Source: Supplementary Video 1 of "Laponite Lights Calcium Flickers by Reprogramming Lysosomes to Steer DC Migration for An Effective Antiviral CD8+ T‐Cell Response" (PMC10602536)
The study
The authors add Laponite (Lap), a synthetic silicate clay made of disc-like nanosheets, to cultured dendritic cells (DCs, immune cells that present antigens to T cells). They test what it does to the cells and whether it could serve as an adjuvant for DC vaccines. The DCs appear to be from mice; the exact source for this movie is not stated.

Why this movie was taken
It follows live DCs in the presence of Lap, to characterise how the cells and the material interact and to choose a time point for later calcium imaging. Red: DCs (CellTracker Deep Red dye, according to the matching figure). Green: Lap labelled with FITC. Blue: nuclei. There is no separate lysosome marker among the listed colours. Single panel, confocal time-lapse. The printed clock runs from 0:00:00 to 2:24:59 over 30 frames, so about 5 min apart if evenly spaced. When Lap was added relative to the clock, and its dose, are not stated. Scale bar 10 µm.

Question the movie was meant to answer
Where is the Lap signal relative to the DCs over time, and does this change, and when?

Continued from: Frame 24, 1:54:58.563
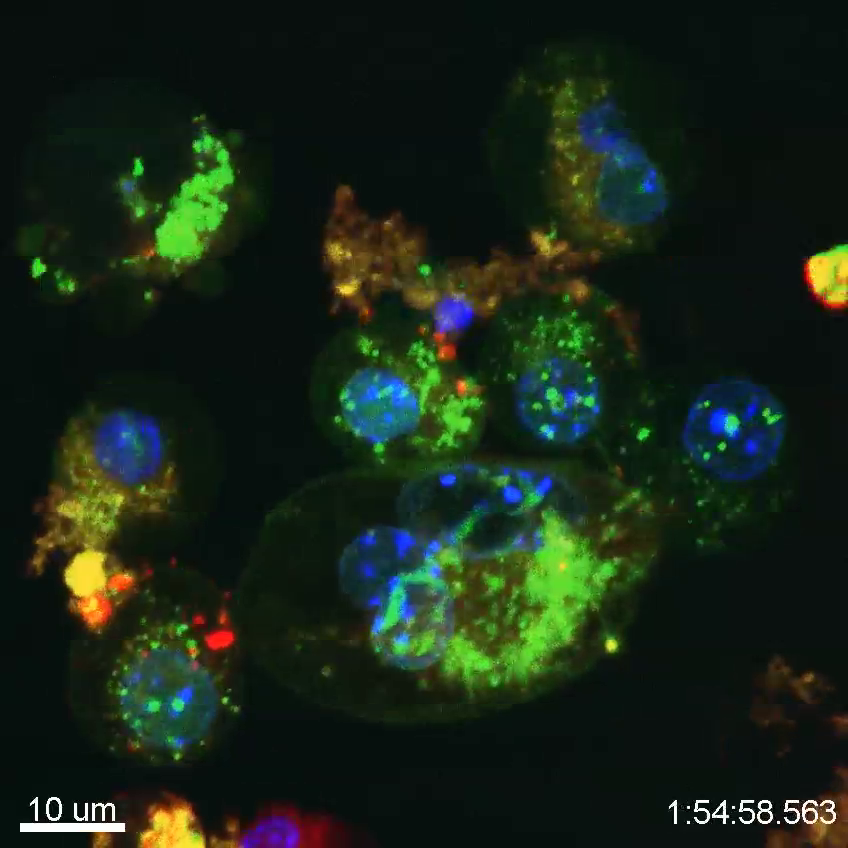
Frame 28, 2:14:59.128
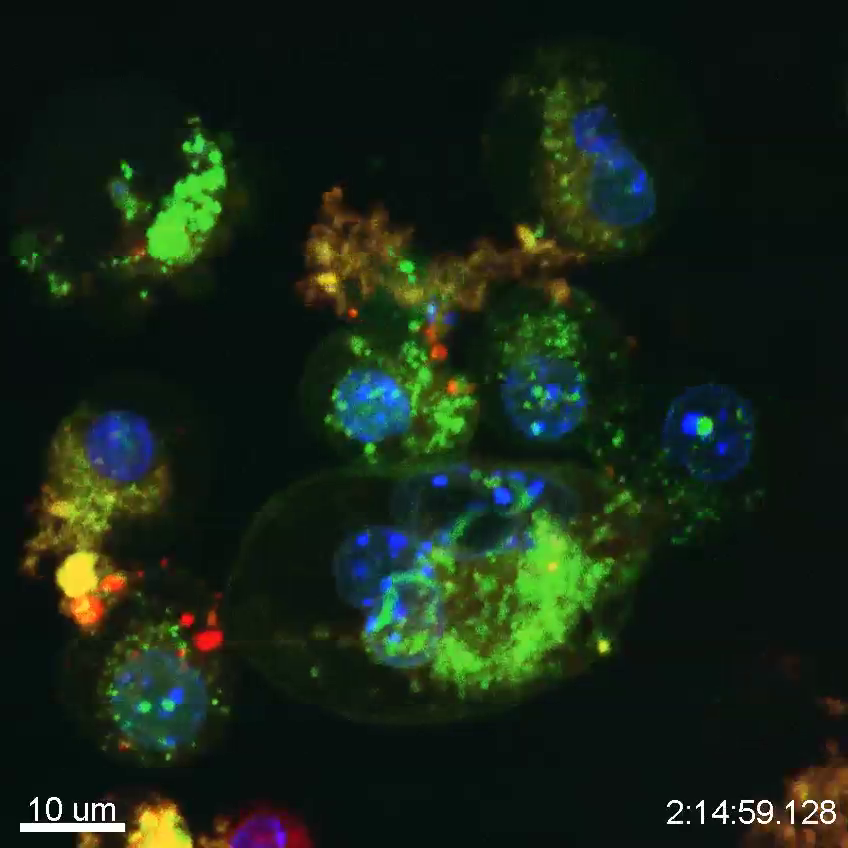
Death here is nearly complete, but one unlabelled cell, between the loose Laponite and the first-filled DC, now gives way. Its nucleus had already condensed; green-channel-free until late, its surroundings gain faint FITC and bright puncta from 1:55 to 2:00. By 2:05 the nucleus has shrunk to small pieces beside FITC puncta and does not recover, much as in the isolated DC. This was probably a condensed, dying cell whose membrane finally leaked, though loss of focus could add to the nuclear change.

In the long-permeable cell without CellTracker, several outer intranuclear FITC foci fade between 2:05 and 2:15, while one beside a chromocentre becomes rounder and dominant. The nuclear outline narrows and the chromocentres rearrange in the same frames, so rotation, shrinkage or a depth change is the simpler reading; release of probe from weaker sites, with retention at a nucleolar remnant, is possible.

Elsewhere, granular FITC is stable while the isolated DC's balloon stays faint. The clump remains outside, and the CellTracker-bright edge cell still shows no clear filling.

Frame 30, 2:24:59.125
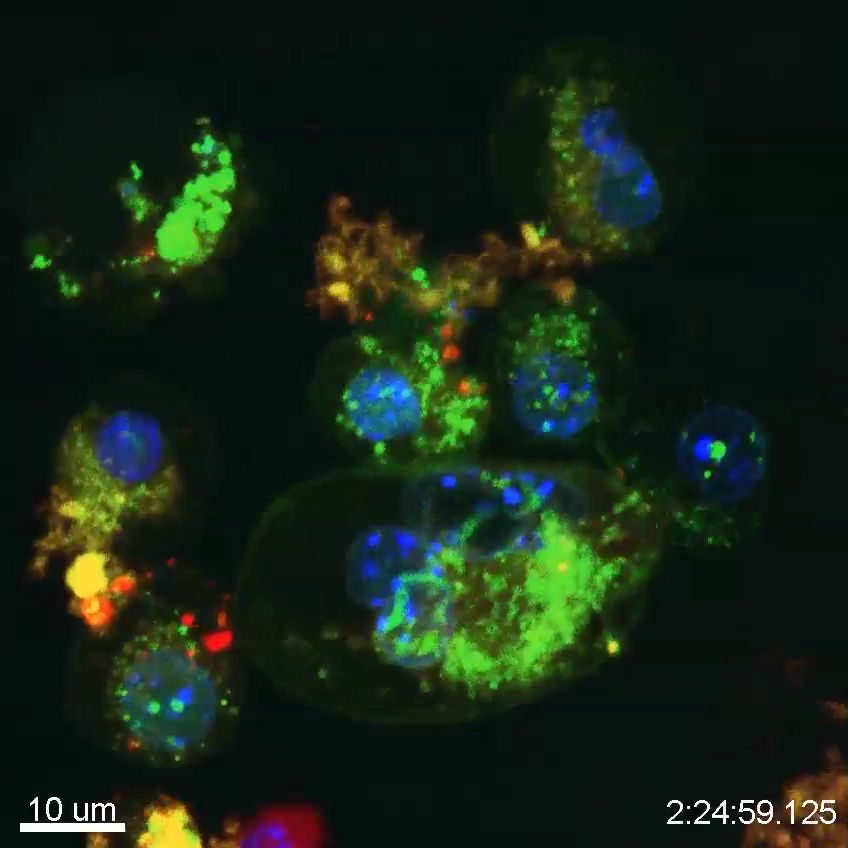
The leaked DCs have reached a stable end state: FITC stays on granular cytoplasm and nuclear foci, with no fresh wave of filling. The nuclear fragments of the last unlabelled cell fade further.

The long-permeable cell's nucleus shifts about 2.5 µm relative to its neighbours; a lost FITC focus reappears inside it while some puncta beside it vanish. This supports rotation or a depth change over selective probe release, and the dominant focus stays beside its chromocentre.

The CellTracker-bright edge cell still excludes FITC and bulges further into view as its nucleus lies off to one side. It is probably alive and moving, although it has lain beside a Laponite-bearing body throughout its time in view, so DCs differ in susceptibility, or in exposure.

Overall, FITC reached cell interiors between about 15 and 95 min in most cells, by leakage more than visible engulfment, while the clump stayed outside. Without a lysosome marker or a Laponite-free control in this movie, prior endosomal uptake, lysosomal rupture and light damage remain open.

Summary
Dendritic cells normally engulf particles into vesicles. Here, FITC-Laponite begins mostly outside or at cell margins, as aggregates, while the DCs keep CellTracker inside. Contact precedes the first frame. From 15 min, the cells change one by one. FITC usually appears in the nucleus, then fills the cytoplasm as diffuse CellTracker falls and the cell swells, most simply explained by a leaking membrane. The first DC loses CellTracker before FITC enters and fills by 25–30 min, its neighbour and the large spread cell from 40–55 min, two more by 60–65 min, the DC above the clump by 80 min, and the blebbing isolated DC by 95 min. Within roughly 10–25 min of filling, diffuse FITC generally fades, leaving granules and nuclear foci, probably probe bound to organelles, proteins or nucleoli. A small unlabelled cell with a condensed nucleus fails near 2:00. By 2:25 the leaked cells are stable, while an edge DC beside a Laponite-bearing body still excludes FITC. Whether Laponite, illumination or both caused the damage is unresolved.

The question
The movie answers this partly. Location and timing are fairly clear: FITC is mainly extracellular or at cell margins at 0:00, diffuse and nuclear in the first DC by 0:30, inside several cells at 0:45, filling most at 1:20, and chiefly granular from 1:35 to 2:25. The change is asynchronous, from 15 to 95 min in most DCs. The mechanism is not settled. Leakage fits the filling better than engulfment. Small FITC puncta do lie within the spread cell's granular region from the start, and one moves from the isolated DC's rim to beside its nucleus, so limited uptake, and later lysosomal rupture, remain possible. In stem cells, FITC-nanosilicate was found on the membrane and in vesicles and near the nucleus after up to 48 h (PMC6351553). FITC may also have detached from Laponite. For calcium imaging, the first 10 min on this clock precede visible nuclear entry, but the unknown addition time limits that advice. In the paper's calcium movies, one Laponite-treated DC gives seven further transients after an initial high signal, each returning to baseline, while one buffer-treated DC gives none, so Laponite can stimulate a cell without immediate rupture.

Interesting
First, Laponite gains CellTracker-channel signal relative to FITC from early on. The clump beside two DCs goes from a ratio of about 0.7 to 1.2 by 50 min and stays near 1.3, starting before its neighbours fill; loose Laponite lying away from cells roughly doubles its ratio. The clay may adsorb free dye or released, dye-labelled protein, possibly antigen. Confidence is moderate for the trend and low for the cause, because FITC bleaching, focus or spectral overlap could contribute. Add free dye, or lysate from CellTracker-labelled cells, to Laponite without cells, with single-dye controls.

Second, FITC concentrates in persistent intranuclear foci and, in the spread cell, elongated bodies that bend as one nucleus collapses. The probe may bind basic nucleolar proteins. Confidence is high for the pattern and low for its identity. Co-stain fibrillarin or nucleophosmin, compare free FITC, and locate Laponite by electron microscopy or silicon mapping.

Third, membrane failure is staggered, and blebbing precedes it in two DCs. The isolated DC, with only a few small Laponite puncta, is among the last to fail. Cells may differ in repair capacity, dose or light sensitivity. Confidence is high for staggering and low for cause. Image with a death dye, caspase reporter and lysosome marker, using Laponite-free and low-light controls.

